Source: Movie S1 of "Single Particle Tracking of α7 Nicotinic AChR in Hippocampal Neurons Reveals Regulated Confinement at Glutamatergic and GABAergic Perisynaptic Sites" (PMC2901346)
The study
The authors follow single α7 nicotinic acetylcholine receptors on the surface of living cultured rat hippocampal interneurons, and test how the receptors' sideways movement in the membrane depends on their location, the cytoskeleton and neuronal activity.

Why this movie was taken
It is part of the basic description of receptor movement, in neurons about three weeks in culture; no drug treatment is mentioned for it. Green is α-bungarotoxin coupled to Alexa Fluor 647, which shows the overall distribution of surface α7 receptors; it is a still image taken at t = 0, so it does not change. Red spots are quantum dots, each attached through biotinylated α-bungarotoxin to a single receptor; red over green looks orange or yellow. Quantum dots blink on and off, so a spot can vanish briefly without its receptor leaving. Single panel; the printed clock runs from 0.00 to 29.30 s. The methods give recording at 20 frames per second, at 37°C. Scale bar 10 µm.

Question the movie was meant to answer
How do single α7 receptors move over the cell surface, and does their movement differ between areas with different amounts of α-bungarotoxin labelling?

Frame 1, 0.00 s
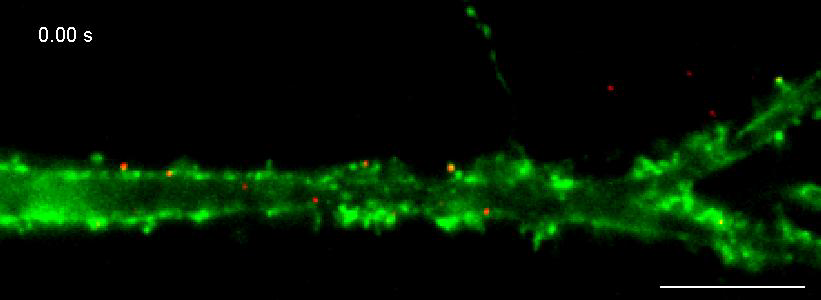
This is a stretch of interneuron dendrite, a shaft about 4 µm thick that forks into two branches, and its plasma membrane carries α7 nicotinic receptors. From other work, these are usually five-subunit, calcium-permeable channels opened by acetylcholine or choline. In the membrane, such receptors can drift by thermal motion until scaffolds, the cortical cytoskeleton or crowded neighbours hold them, so each patch's receptor content probably reflects a balance between arrival, capture and escape. α-Bungarotoxin blocks the agonist sites, so the tagged receptors report movement rather than channel activity.

At the start, the receptor population is unevenly distributed: toxin labelling is concentrated in patches and small protrusions along the dendrite's edges and around the fork, with weaker, diffuse labelling over the shaft. Some edge brightness may come from viewing membrane side-on, but the discrete clusters suggest real local accumulation. About a dozen quantum dots sample this population. Some lie on or beside the rich patches, others on weakly labelled shaft, and three sit off the labelled dendrite, perhaps on a fine unlabelled process or stuck to the substrate.

One frame cannot show mobility. The test is whether receptors in rich patches stay confined while those on sparse membrane roam, remembering that the toxin map is fixed at time zero.

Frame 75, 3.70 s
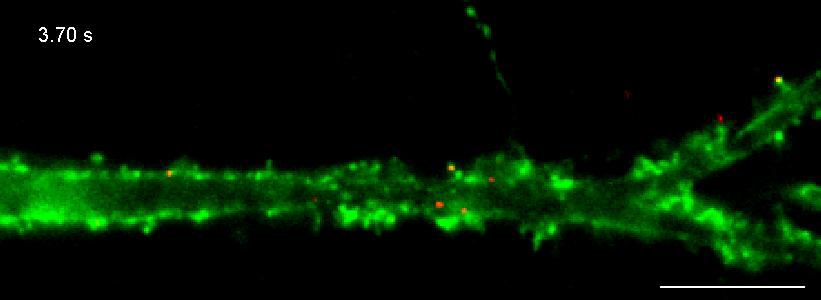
The receptors already fall into distinct behaviours. Most on the dendrite hold position for 3.7 s, while a few wander by a micrometre or more. Tagged receptors on edge patches and on the upper branch reappear in place between blinks, as capture by a scaffold or crowding would predict. Yet several on the weakly labelled shaft also stay put, one of them to within a few hundredths of a micrometre, so toxin density alone does not predict immobility.

One receptor beside the rich patch before the fork roams within about 0.7 µm for just over 2 s, then moves roughly 1.4 µm away from the fork and onto the patch's margin, mostly in the last 1.2 s. It was never tightly held, so diffusion into the patch explains this as well as release from a weak restraint.

The off-dendrite receptors move most. One shuttles back and forth along a nearly straight line, as diffusion on a thin process would look; this makes my earlier substrate-stuck alternative unlikely. A second moves about 3.3 µm outward by 2.1 s along another line, then is only glimpsed. A third, starting on the inward stretch of that second line, reaches the edge of a labelled protrusion on the upper branch by 2.1 s and, if it is the same dot after a dark period, jitters there. The two shared one line, so an unlabelled thin process may arise from, or touch, this protrusion.

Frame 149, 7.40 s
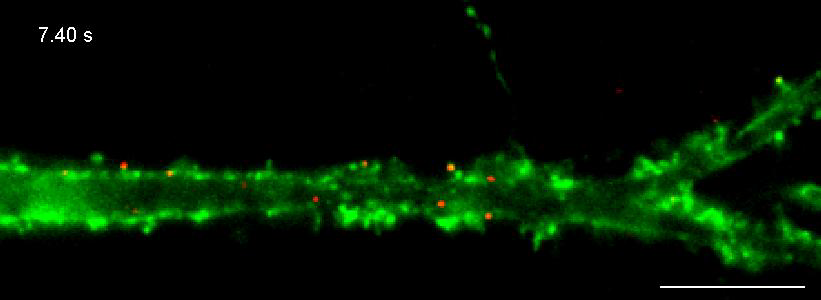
Most tagged α7 receptors remain held in place, but mobility varies sharply between close neighbours. The roamer beside the rich patch, probably the one that moved onto its margin earlier, pauses for about 0.6 s, then drifts roughly 1.8 µm toward the fork in uneven steps, ending where labelling is sparser. The patch therefore did not keep it. Another receptor, initially under 2 µm away, barely moves. Restraint therefore seems to act on individual receptors or submicrometre membrane sites, plausibly through brief scaffold or cytoskeletal contacts.

Sparse labelling still does not guarantee freedom, since several shaft receptors stay put. A receptor that reappears on an upper-edge protrusion holds still for 3 s in its former place, so its dot had blinked.

The receptor at the edge of the upper branch's protrusion is not tightly captured: it ranges over more than 1 µm, slipping along the protrusion's edge and out along the off-dendrite line and back. A different receptor, at a protrusion tip farther along the upper branch, stays within about 0.1 µm. The off-dendrite receptor on the other line travels nearly 2 µm, then retraces about 1 µm in 0.6 s; the reversal favours diffusion along a thin process over steady motor transport.

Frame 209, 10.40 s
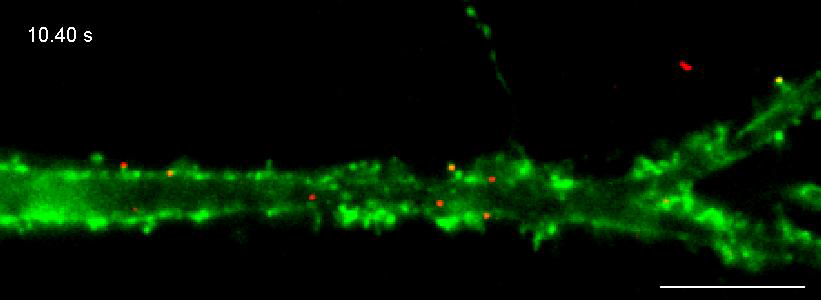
A shaft receptor abruptly becomes mobile. It sat on weakly labelled membrane within a few hundredths of a micrometre until about 9.1 s; it then starts to stray and covers roughly 0.7 µm by 10.4 s. Loss of an anchor would explain a change this sharp, and shows that restraint here belonged to the receptor's attachment rather than to dense labelling around it.

Off the dendrite, the receptor that had jittered beside the upper branch leaves it. It moves out about 1.7 µm in 0.5 s, returns almost to the branch edge by 8.9 s, then runs outward more than 4 µm in the last 1.5 s. All its positions fall close to one line, as expected for nearly one-dimensional diffusion along a thin process unseen in the toxin map, and that process evidently meets or overlies the branch. Its companion on the other line shuttles over about 2.5 µm, so both are mobile.

Most other receptors on the dendrite stay held. One in the rich patch at the fork flickers within roughly 0.7 µm, and an upper-edge receptor reappears in place after a dark spell, both consistent with confinement. The probable earlier roamer now ranges only about 0.35 µm on sparser membrane, suggesting a brief restraint. The receptor at the protrusion tip farther along the upper branch is a separate one and has hardly moved since the start.

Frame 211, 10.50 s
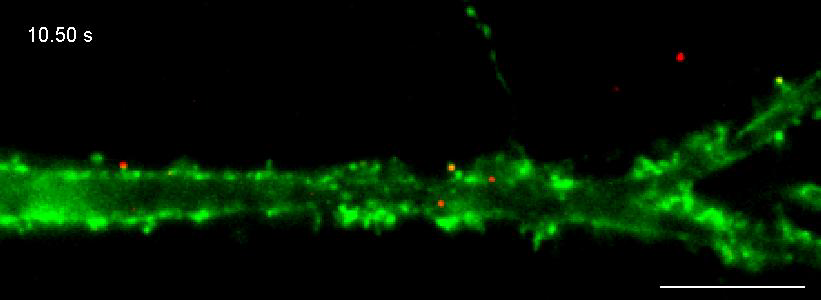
Within only a tenth of a second, the α7 receptor far off the dendrite shows how fast unrestrained movement can be. It is smeared along its path at the start, shifts about 0.6 µm in the next 50 ms along roughly the same line, then advances only about 0.2 µm. Motors typically travel near 1 µm/s, so carrying a receptor that far would take roughly half a second. The burst followed by slowing fits diffusion better, although flicking of an unseen thin process could add to it. One such step is too little to give a diffusion coefficient. Its dim companion shifts 0.3–0.4 µm and back, close to what a faint dot allows us to locate.

On the dendrite, the receptors still bright, including the one at the protrusion tip, hold within about 0.1 µm. The fork receptor shifts roughly 0.4 µm before going dark, still within its earlier range. Others fade without visible departure, most simply explained by blinking rather than release or internalisation.

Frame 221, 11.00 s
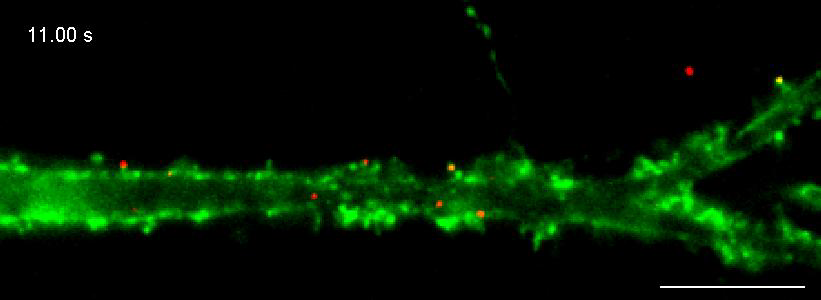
The unrestrained α7 receptor off the dendrite reverses again, covering about 0.75 µm back toward the upper branch by 10.65 s. Its dot is dark at 10.75 s, reappears about 0.6 µm farther out at 10.85 s, then travels about 1 µm toward the branch in the last 0.15 s. If it is the same receptor, this back-and-forth, with all its positions close to one line, further supports diffusion along a thin, unseen process and argues against steady motor transport.

On the dendrite, the lit receptors mostly stay held: those on the shaft and upper edge, and the one at the protrusion tip, shift by no more than about 0.2 µm. Two dots that return after dark periods, on the shaft and the upper edge, also keep their places. One receptor that lights up beside the rich patch before the fork drifts about 0.4 µm in 0.25 s, so dense labelling nearby does not fully arrest it. A shaft dot going dark is probably blinking.

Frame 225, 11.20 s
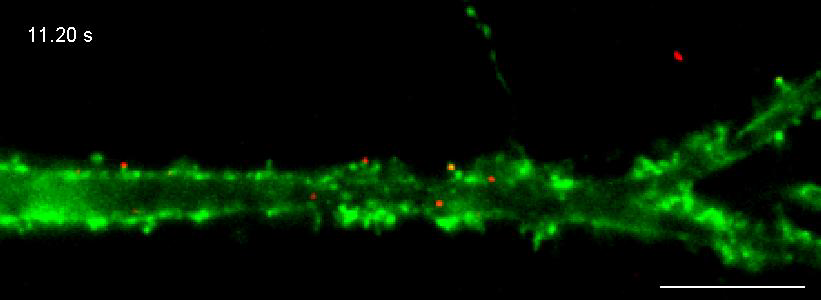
The unrestrained α7 receptor off the dendrite turns round again, moving about 1.3 µm away from the upper branch in 0.2 s, back over much of the ground it had just covered. It goes in uneven steps of roughly 0.6 and 0.35 µm, hardly shifts for 50 ms, then moves another 0.4 µm. Its dot is drawn out along the path in several exposures, as expected if the receptor moves while the image is being collected. Uneven steps and another reversal fit diffusion along an unseen thin process, although some sway of that process remains possible.

On the dendrite, the receptors stay held. A dot appears on moderately labelled membrane before the fork and then stays within about 0.1 µm. It probably blinked on: the receptor that had been drifting by the nearby rich patch is still lit alongside it, so this is not that receptor having jumped. That drifter now jitters within about 0.2 µm, then goes dark without visible departure. The protrusion-tip dot dims in place, probably also blinking.

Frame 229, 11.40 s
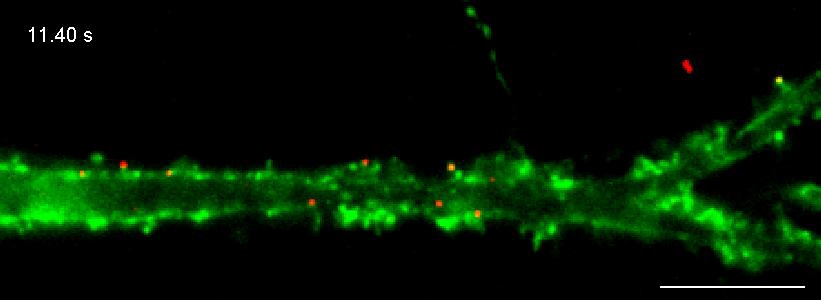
The unrestrained α7 receptor off the dendrite reverses yet again, ending about 1 µm closer to the upper branch. It barely advances for 0.1 s, covers about 0.7 µm in the next 50 ms, then shifts its centre only slightly, although its dot is stretched along the path and so was probably moving during that exposure. Pausing and then jumping fits random steps along a thin, unseen process; transient obstacles on that process could also produce it.

On the dendrite, most receptors stay held within about 0.2 µm. The receptor on sparsely labelled shaft that broke loose at about 9.2 s keeps wandering, drifting about 0.4 µm, mostly in the last 0.1 s, so it has not been recaptured. The protrusion-tip receptor brightens again in place, supporting blinking rather than departure. A dot also returns beside the rich patch before the fork; it is probably the earlier drifter, now nearly still. Another dims without moving.

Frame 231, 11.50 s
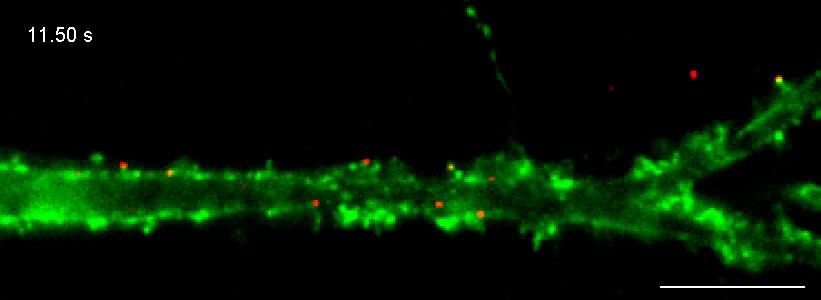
The unrestrained α7 receptor off the dendrite continues toward the upper branch, advancing about 0.6 µm in the first 50 ms and only about 0.1 µm in the next. Its dot is compact once it slows, whereas it was stretched along the path before. This is another uneven step, compatible with diffusion along the unseen process; with no reversal this time, the interval alone cannot distinguish diffusion from other causes. A second off-dendrite dot lights up nearly 6 µm away, on the companion's separate line, shifts roughly 0.2 µm and fades. It is probably the companion returning from a dark period.

On the dendrite, the loosened receptor on sparse shaft membrane moves another 0.3 µm or so toward the rich patches between it and the fork, mostly in the last 50 ms. A receptor beside the rich patch before the fork shifts about 0.2 µm, near the limit of localisation. The protrusion-tip receptor and most others stay held. Two upper-edge dots dim, one in place and one within about 0.2 µm, probably from blinking.

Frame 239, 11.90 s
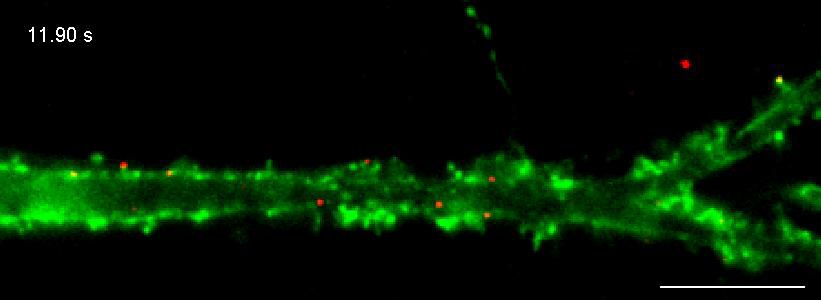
Both α7 receptors off the dendrite are diffusing, and in opposite senses, which makes sway of a single shared process an unlikely cause. The fast one first shifts about 0.4 µm toward the upper branch, its dot stretched along the path, then turns and travels about 1.2 µm outward in uneven steps with brief near-stops. The faint companion advances about 1.4 µm toward the upper branch in 0.4 s, so calling it the slower one no longer fits; it too can move faster than typical motor transport.

On the dendrite, the receptor beside the rich patch before the fork jumps about 0.4 µm around 11.6 s, then holds there, as expected if it slips from one small confining site to another. The loosely restrained shaft receptor creeps another 0.3 µm toward the rich patches. An upper-edge receptor brightens and drifts a similar distance. The protrusion-tip receptor and most others stay held, while one edge dot goes dark in place, probably blinking.

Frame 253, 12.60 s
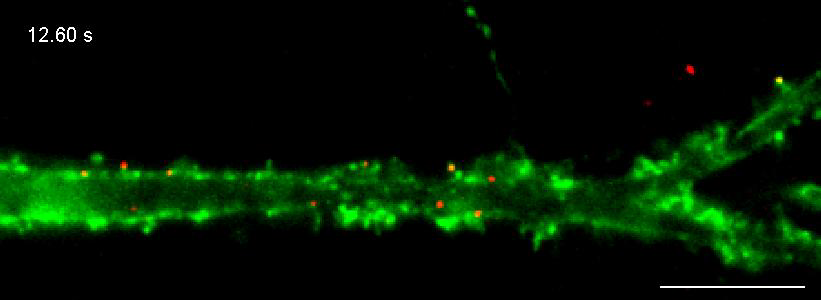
The fast α7 receptor off the dendrite has slowed sharply: for 0.7 s it stays within about 0.5 µm, having travelled more than a micrometre in the previous 0.4 s. Its dot is still stretched in some exposures, so it probably jitters inside a transient obstacle or trap on the unseen process; a run of small random steps is also possible. Its faint companion, if the same dot throughout, advances another 1.3 µm or so toward the upper branch, mostly in a quick first step and a late one.

On the dendrite, edge labelling does not guarantee capture, since the upper-edge receptor farthest from the fork slides about 0.9 µm along labelled membrane. The loosely held shaft receptor reverses, moving about 0.5 µm away from the rich patches, which argues that its earlier creep was not directed toward them. The receptor beside the patch before the fork hops about 0.4 µm around 12.2 s, holds, then shifts slightly farther, again suggesting neighbouring confining sites. An upper-edge dot lights up and stays put, probably after blinking; the protrusion-tip receptor remains held.

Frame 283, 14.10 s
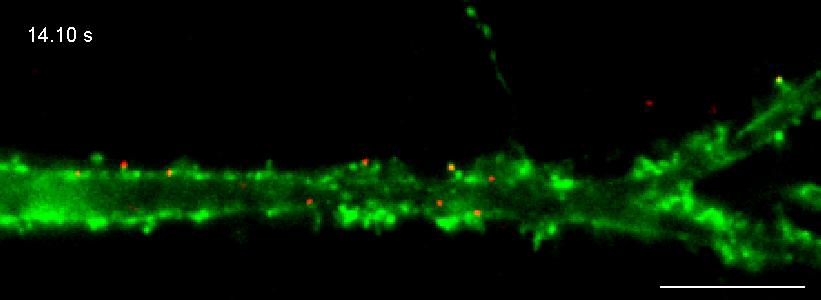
The fast α7 receptor off the dendrite leaves the site where it had lingered, so any trap on the unseen process was short-lived. It shifts about 0.4 µm toward the upper branch, then covers just over 1 µm in each of the next two quarter-seconds, faster than typical motor transport. After 13.35 s it slows and lies near the branch at 13.60 and 14.10 s, about 3.2 µm from where it started. Its dot fades on the way, so identity is probable rather than certain. The companion only moves out about 0.8 µm and back, again showing diffusion without net travel.

On the dendrite, an upper-edge receptor over the rich patches, held within about 0.2 µm for most of the movie so far, hops about 0.5 µm at 13.05 s and is back in its old place 0.2 s later, as if it briefly visited a second site. The upper-edge receptor farthest from the fork slides back by about 0.6 µm. The loosely held shaft receptor wanders over nearly 1 µm and partly returns, and one receptor beside the rich patch ventures 0.4 µm and comes back, both consistent with weak confinement. The protrusion-tip receptor goes dark and reappears in place, and most others stay held. A dot lights up briefly in the fork's rich patch, probably a blinking receptor.

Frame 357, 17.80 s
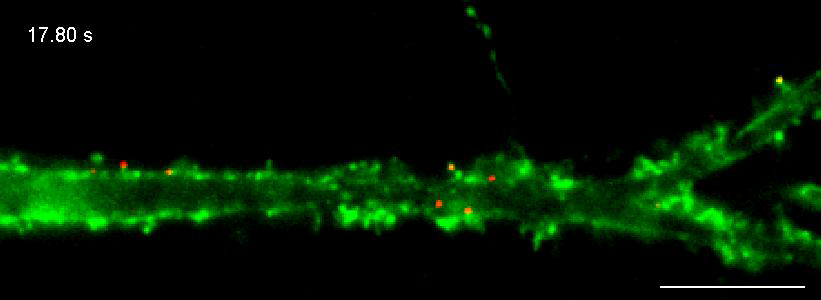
The α7 receptor nearest the upper branch diffuses out and back: it is about 2.3 µm farther out by 14.70 s, lingers near there until 15.35 s, then returns in shrinking steps to within a few tenths of a micrometre of its 14.10 s position by 17.20 s. Its positions again fall near the same line. The companion, faint but often lit at the same moments, keeps to its own line, retreating more than 2 µm from the branch and returning partway, so the two have not swapped identities.

On the dendrite, the upper-edge receptor over the rich patches repeats its hop of about 0.5 µm at 14.2 s and this time does not go back before its dot fades at about 15 s. The upper-edge receptor farthest from the fork slides about 1.5 µm toward the fork by 15.95 s, then about 1 µm back, so its earlier slide was probably diffusion. The receptor on the rich patch before the fork wanders over about 1.1 µm, while its neighbours barely move, which suggests a loose domain around one receptor rather than uniform restraint. In the fork's rich cluster, dots about 1 µm apart are lit in the same frame, so these are two receptors: one nearly fixed, the other jittering within about 0.7 µm. The protrusion-tip receptor stays held.

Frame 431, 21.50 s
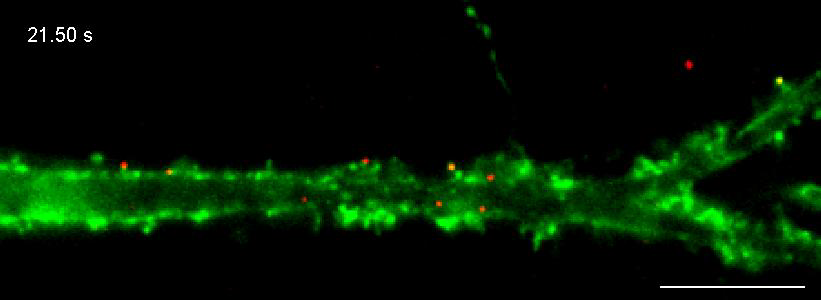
The rich-patch wanderer before the fork again leaves its edge: after hovering over the patch margin until about 18.9 s, this α7 receptor moves about 1.2 µm toward the fork onto sparser membrane by 21.5 s, in forward and backward steps. It crossed the same margin in both directions earlier, and its near neighbours stay within about 0.1 µm. The stepping favours an individual receptor diffusing across an open patch margin over drift of a whole domain; exchange between rich and sparse membrane therefore seems possible. The upper-edge receptor over the rich patches lights up again in its second place at about 19.6 s, returns the 0.5 µm to its original place by 20.3 s and holds there, as a receptor switching between two neighbouring sites would. The fixed fork receptor stays within about 0.2 µm.

Off the dendrite, the receptor near the upper branch lingers and makes small excursions until 20.7 s, then bursts outward by about 3.6 µm in 0.35 s, roughly ten times typical motor speed, before drifting about 1 µm back. The companion moves about 2 µm toward the branch by 19.75 s, then more than 5 µm away by 21.15 s. The two paths diverge and both dots are often lit together, suggesting two thin processes or a branched one. The protrusion-tip receptor stays held.

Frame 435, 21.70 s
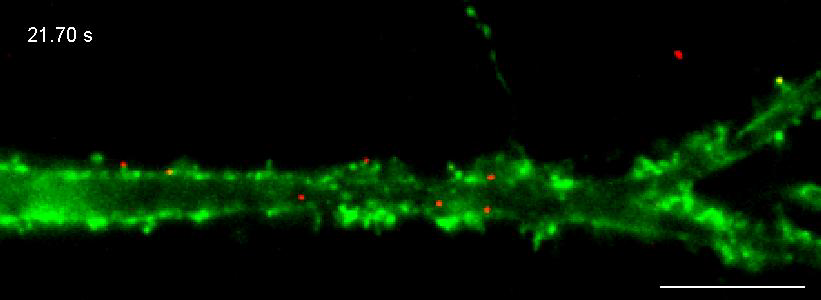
The α7 receptor off the dendrite pauses and then jumps outward. It advances only about 0.25 µm in the first 0.15 s, then about 0.75 µm farther from the upper branch in the last 50 ms, its dot stretched along the path. That step is again faster than typical motor transport. Random diffusion along an unseen thin process could produce it, as could release from a brief obstacle. The faint companion fades at once, so it offers no comparison.

On the dendrite, the probable escapee from the rich patch holds for 0.1 s, then moves about 0.35 µm toward the fork, extending its excursion over sparser membrane. The uneven advance favours a receptor moving individually over slow drift of a whole domain. The loosely held shaft receptor shifts about 0.3 µm away from the rich patches and then holds. Other lit receptors, including the one at the protrusion tip, stay held. One upper-edge dot disappears after holding its place, most simply explained by blinking.

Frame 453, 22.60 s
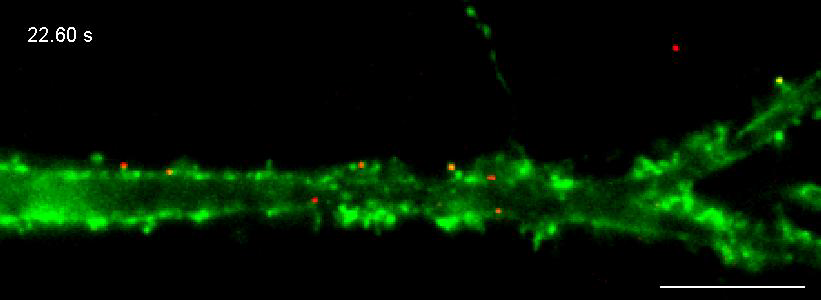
The loosely held α7 receptor on sparse shaft membrane travels nearly 1 µm toward the rich patches, undoing its recent retreat, and arrives at the very spot where it was anchored until about 9 s, still well over a micrometre short of the large patch. Its pace, about 1 µm/s with a dark gap, would suit a motor, but its past reversals favour diffusion; whether it will be held here again is not yet shown.

The probable escapee from the patch before the fork moves another 0.7 µm or so toward the fork, partly stepping back once, again as an individual rather than with its neighbours. The upper-edge receptor over the rich patches hops about 0.5 µm to near its second place by 22.00 s, then holds, further supporting a switch between two confining sites. Another upper-edge dot lights up and stays put, probably the one lost just before, which supports blinking. The protrusion-tip receptor stays held.

Off the dendrite, the receptor that had jumped outward now wanders back and forth within about 1.2 µm, so the jump was not the start of a sustained run. Its companion, when next lit at 22.1 s, lies about 2.4 µm nearer the branch.

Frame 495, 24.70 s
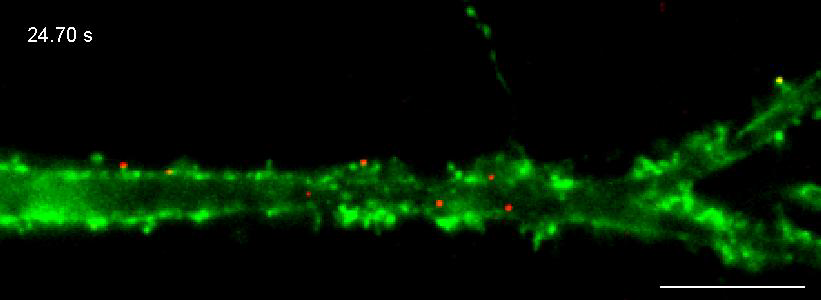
The loosely held α7 receptor is not re-anchored at its old spot. It stays there until 22.95 s, retreats about 1.3 µm obliquely across the shaft toward its upper edge by about 23.6 s, then returns partway. This favours weakly confined diffusion: neither the former anchoring place nor the nearby dense labelling retains it.

The probable escapee before the fork stays within about 0.3 µm until 24.00 s, then moves about 0.7 µm farther toward the fork. Renewed movement suggests another brief restraint. A receptor beside the rich patch before the fork lights up again in the place it has kept from the start, so it had only blinked. The protrusion-tip receptor stays held.

Off the dendrite, the bright receptor hovers, then travels about 3.3 µm outward between 22.95 and 24.00 s before lingering at the limit of view, again consistent with intermittent diffusion. Over the same time its dimmer companion moves about 3 µm along its own line toward the upper branch, ending roughly 1.5 µm from the labelled membrane. Opposite travel at the same moment again argues for independent diffusion on separate paths.

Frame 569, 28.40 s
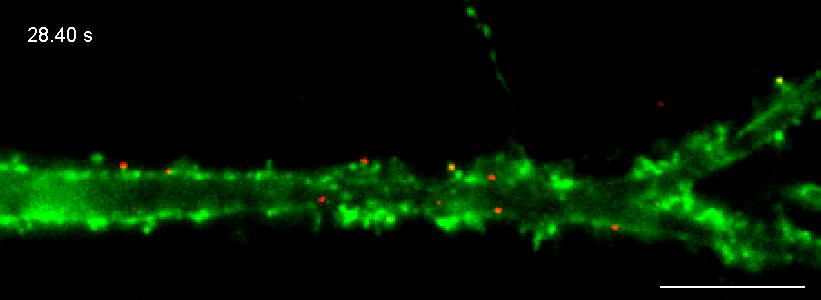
Some α7 receptors on the sparse shaft still wander back and forth, while their neighbours stay held. The loosely held one drifts about 1 µm back toward the rich patches, undoing its last retreat but still about 1 µm short of the large patch. The probable escapee stops advancing: it jitters within about 0.6 µm until 27.15 s, then moves more than 1 µm back, so its progress toward the fork was probably diffusive. The upper-edge receptor over the rich patches goes to its outer place at 24.75 s, then shifts back and forth by up to 0.5 µm, its clearest sign of switching sites. Near the lower edge before the fork, a dot, if one receptor, moves about 1.5 µm away from the fork, partly returns, then holds.

At the fork's rich cluster, the two dots about 1 µm apart are repeatedly lit in the same frames, confirming one fixed and one jittering receptor rather than one switching sites. Several edge receptors reappear in place, and the protrusion-tip receptor stays held. So does a faint receptor on weakly labelled shaft, another exception to simple density dependence.

Off the dendrite, two receptors are lit about 7 µm apart at 27.80 s, so the one nearer the branch is not the outer one having returned; it lies on the companion's line. It wanders over roughly 2 µm, while the outer reappears where it lingered.

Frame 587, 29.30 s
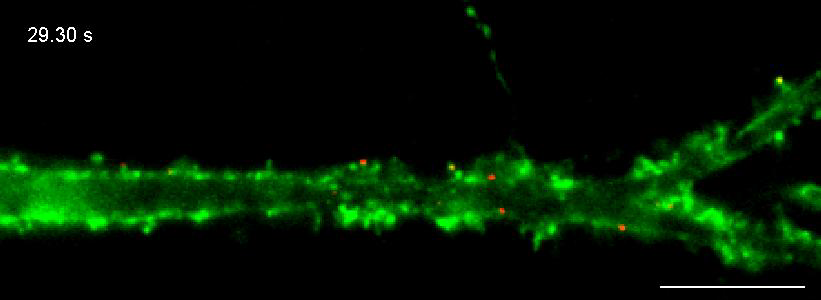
Over this last interval, the loosely held α7 receptor on the sparse shaft stays short of the rich patches until about 29.0 s, then moves roughly 0.9 µm in among the patches, onto a small labelled spot, as its dot fades. It may be entering denser membrane, but whether it will be kept there remains open, as its earlier approaches all reversed. Near the lower edge before the fork, a receptor drifts about 0.4 µm nearer the fork. In the fork's rich cluster, the fixed and the jittering receptor are still lit about 1 µm apart.

Off the dendrite, the inner receptor moves about 1.4 µm farther from the upper branch in 0.3 s, then slows and turns. The protrusion-tip receptor and the long-held receptors along the upper edge keep their places.

Across the movie, this supports local restraint of individual receptors, found on sparse as well as rich labelling, with freest diffusion off the labelled dendrite.

